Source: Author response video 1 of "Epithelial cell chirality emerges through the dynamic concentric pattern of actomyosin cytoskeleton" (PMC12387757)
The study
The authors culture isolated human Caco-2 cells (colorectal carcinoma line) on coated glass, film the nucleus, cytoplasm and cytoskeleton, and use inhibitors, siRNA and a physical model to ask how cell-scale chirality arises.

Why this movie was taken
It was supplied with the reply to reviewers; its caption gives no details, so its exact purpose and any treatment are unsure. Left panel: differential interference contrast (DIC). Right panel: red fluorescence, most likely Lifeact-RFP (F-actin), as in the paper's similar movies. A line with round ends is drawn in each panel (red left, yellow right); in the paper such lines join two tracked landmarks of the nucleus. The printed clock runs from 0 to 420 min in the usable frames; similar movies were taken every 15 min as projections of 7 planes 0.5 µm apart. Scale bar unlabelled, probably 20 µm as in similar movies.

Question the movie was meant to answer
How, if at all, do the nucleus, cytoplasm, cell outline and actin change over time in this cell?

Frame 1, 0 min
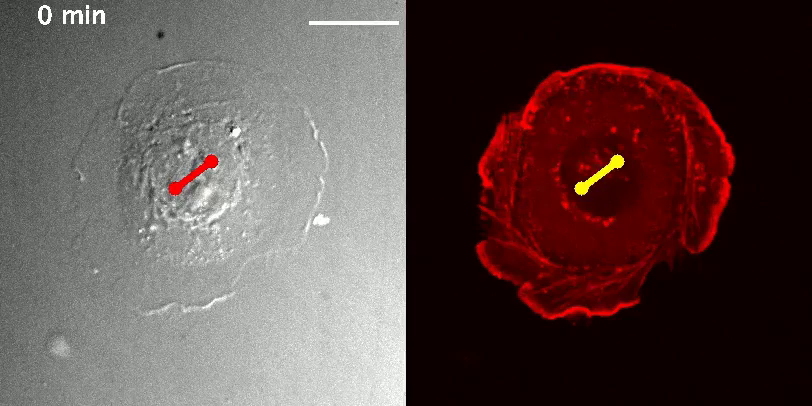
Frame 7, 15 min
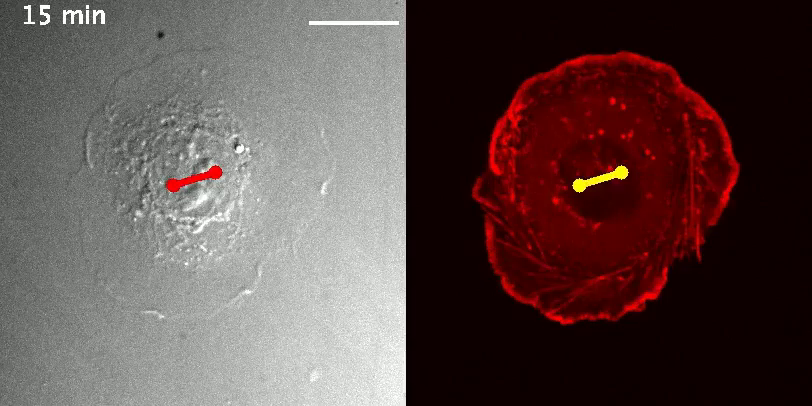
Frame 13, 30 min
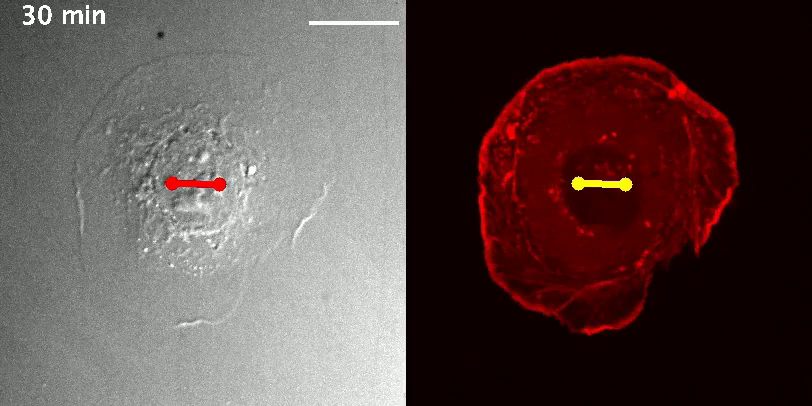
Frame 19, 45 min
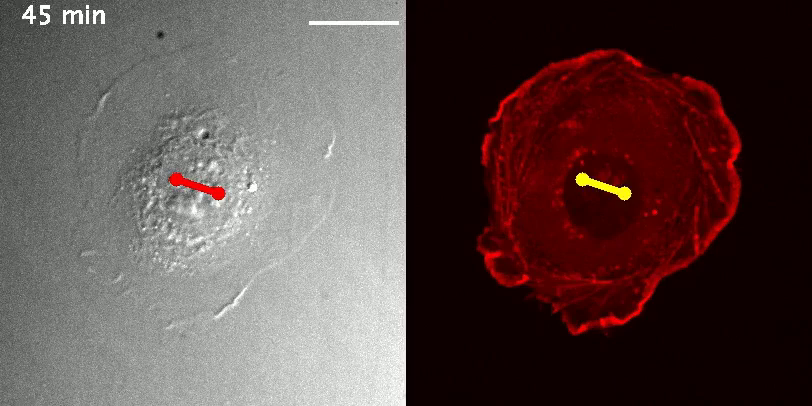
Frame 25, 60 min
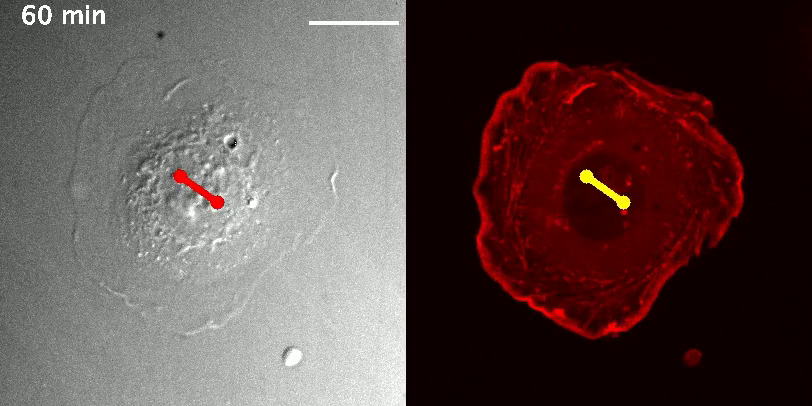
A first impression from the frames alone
The nucleus appears to travel in clockwise loops while it also spins clockwise. The notes call the translation wandering back and forth. Read in sequence, the Lifeact-poor disc moves down to about 75-90 min, left and up by 105-135 min, up and right by 195-210 min, down again by 270-285 min, left by 330-345 min, then up and right to 420 min. That is about two loops in the same sense as the spin. By eye the low points are about 195 min apart and the left extremes about 240 min apart, against about 280 min for one full spin, and the excursion is roughly 10-15 µm. Inference: the nucleus may ride eccentrically in a circulating cytoplasm, so that orbit and spin come from one chiral flow. Two loops could still be chance, or could follow the changing outline.

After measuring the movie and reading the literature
Spinning nucleus wanders; clockwise orbit not proven
In this untreated human gut-derived cell the spinning nucleus also wanders by up to about 16 micrometres and closes one clear clockwise loop, but a matched random-wander test and the other cells do not show that circling is part of the spin.

When a nucleus spins in a circulating cytoplasm, does its centre stay put or is it carried round? The first reader saw about two clockwise loops here. I tracked the Lifeact-poor disc and the cell outline in all 29 real time points.

The test that was asked for does not support a handed orbit. Clockwise area has p 0.16-0.29 against achiral wander of equal persistence; only step shuffling in the lab frame falls below 0.05. Over three spinning cells the combined p is 0.14-0.34.

What is seen is a real wander, 5.4 um rms and about 16 um from top to bottom, with turns in the order described. It contains a thin out-and-back before 150 min and one clear clockwise loop of 42 um2 afterwards. The sense survives subtraction of the cell centroid and is not drift.

A sharper prediction is that orbit and spin share a rate. Here nuclear position follows nuclear angle (R2 0.58, mirror 0.11), with a best orbit rate of 90 deg/h against a spin of 84, and fits its own spin record much better than those of other cells. But I chose this statistic after seeing the path; p is 0.02-0.09 by null and frame, and split in halves it is 0.41 then 0.09.

Other cells divide. With nuclear tracks, 2 of 3 spinning cells are locked clockwise: this one and CK666. The CK666 path fits another cell's spin record just as well, so its lock is weak evidence. The nocodazole cell spins clockwise but loops anticlockwise. The blebbistatin cell, hardly spinning, shows no preference. In SMIFH2 only a rough granule proxy was possible, and it is unreliable and on balance against. Video 1 is the same recording, so there is no second control. Orbit rate about the cell centre is well below the spin rate in every spinning cell tracked, so a simple rigid orbit about that point is not the answer.

I therefore favour unhanded wander of nucleus and granules together (r = 0.96 along y), perhaps helped by protrusions such as the lobe at 195-225 min. An off-centre rotation axis remains possible, at about 25%; its mechanism is untested.

The figures opened plot nuclear angle, speed and flow, never the centre's path. The Methods say the nucleus 'always rotates around the center of the nucleus'. The nearest other paper opened describes nuclei turning with swirling actin, not circling. A preset re-analysis of the paper's 22 control cells would settle it.

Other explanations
1. Off-centre axis: the nucleus turns in the clockwise flow about a point a few um from its centre, so orbit and spin are one motion (about 25%; mechanism untested). For: clockwise spin-locking in 2 of 3 spinning cells with nuclear tracks (main 0.58 vs 0.11; CK666 0.68 vs 0.09, area -25 um2); in main the two halves agree in phase, 107 and 90 deg. Against: 1 of 3, nocodazole, shows none (0.44 vs 0.48). CK666 phase-randomised p is 0.07-0.15, and its path fits the nocodazole spin record as well (0.77 vs mirror 0.30), so its lock is not specific. The SMIFH2 proxy is opposite. Combined lock p 0.015 or 0.058 lab, 0.038 or 0.126 relative, depending on the null, and the statistic was chosen after seeing the path. Regression about the cell centroid gives only -35 deg/h (block CI -70 to -9) against -84 spin in main, -22 against -53 in CK666 and +10 against -49 in nocodazole, so a simple rigid orbit about the cell centre does not fit.
2. Protrusions push the nucleus (about 20%). For: the 195-225 min excursion coincides with the big lower-left lobe. Against: lab-frame nuclear and cell centroids are uncorrelated in main (r = -0.11, -0.07); the clockwise sign survives centroid subtraction. Not tested by edge tracking.
3. Drawn-line or fitting artefact (under 5%). The line is masked and the disc visible; landmark offset 1.6 um; the CK666 line midpoint is not locked (0.11 vs 0.27). In main the line midpoint is locked (0.49 vs 0.15), as landmarks fixed in the nucleus would be in any case.
4. Stage drift does not explain it: cell centroid rms 2.3 um, area of opposite sign, +11 um2.

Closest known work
PMC12387757 (opened): same recording; clockwise spin and circulation; no centroid path, and rotation about the nuclear centre is stated. PMC6432717 (opened, passages): nuclei turn with chiral actin swirling, counter-clockwise in fibroblasts and clockwise in latrunculin-treated keratinocytes; rotation, not looping of the centre. PMC9922260 (not opened; abstract): actin regulators of single-cell chirality. PMC4079688 (not opened; correction notice): nuclear versus cell-centroid motion in glioma cells, oscillation rather than chirality. Left as new: only the unproven possibility of a spin-rate clockwise path of the nuclear centre. The literature search was limited (7 queries).

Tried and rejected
Winding angle (unstable when the path crosses its mean) and mean turning angle (null). Granule-mass centroid: anticlockwise in main, about zero in CK666, anticlockwise in nocodazole; for SMIFH2 one threshold gave -18 um2 (p 0.03-0.08) and another +1.4 um2 with locking opposite, so the proxy is unreliable. Nucleus minus granule mass: clockwise in all 3 spinning cells (p 0.002-0.04), set aside because a lopsided granule cloud carried by the known circulation gives the same sign (its dipole turns about -670 deg in main and -370 in CK666 against spins of -590 and -369). Red-disc fitting failed for CK666, so the DIC rim was used; the DIC rim is poor in main (sd 2.5-2.7 um from the disc). SMIFH2 nucleus obscured by vacuole-like bodies.

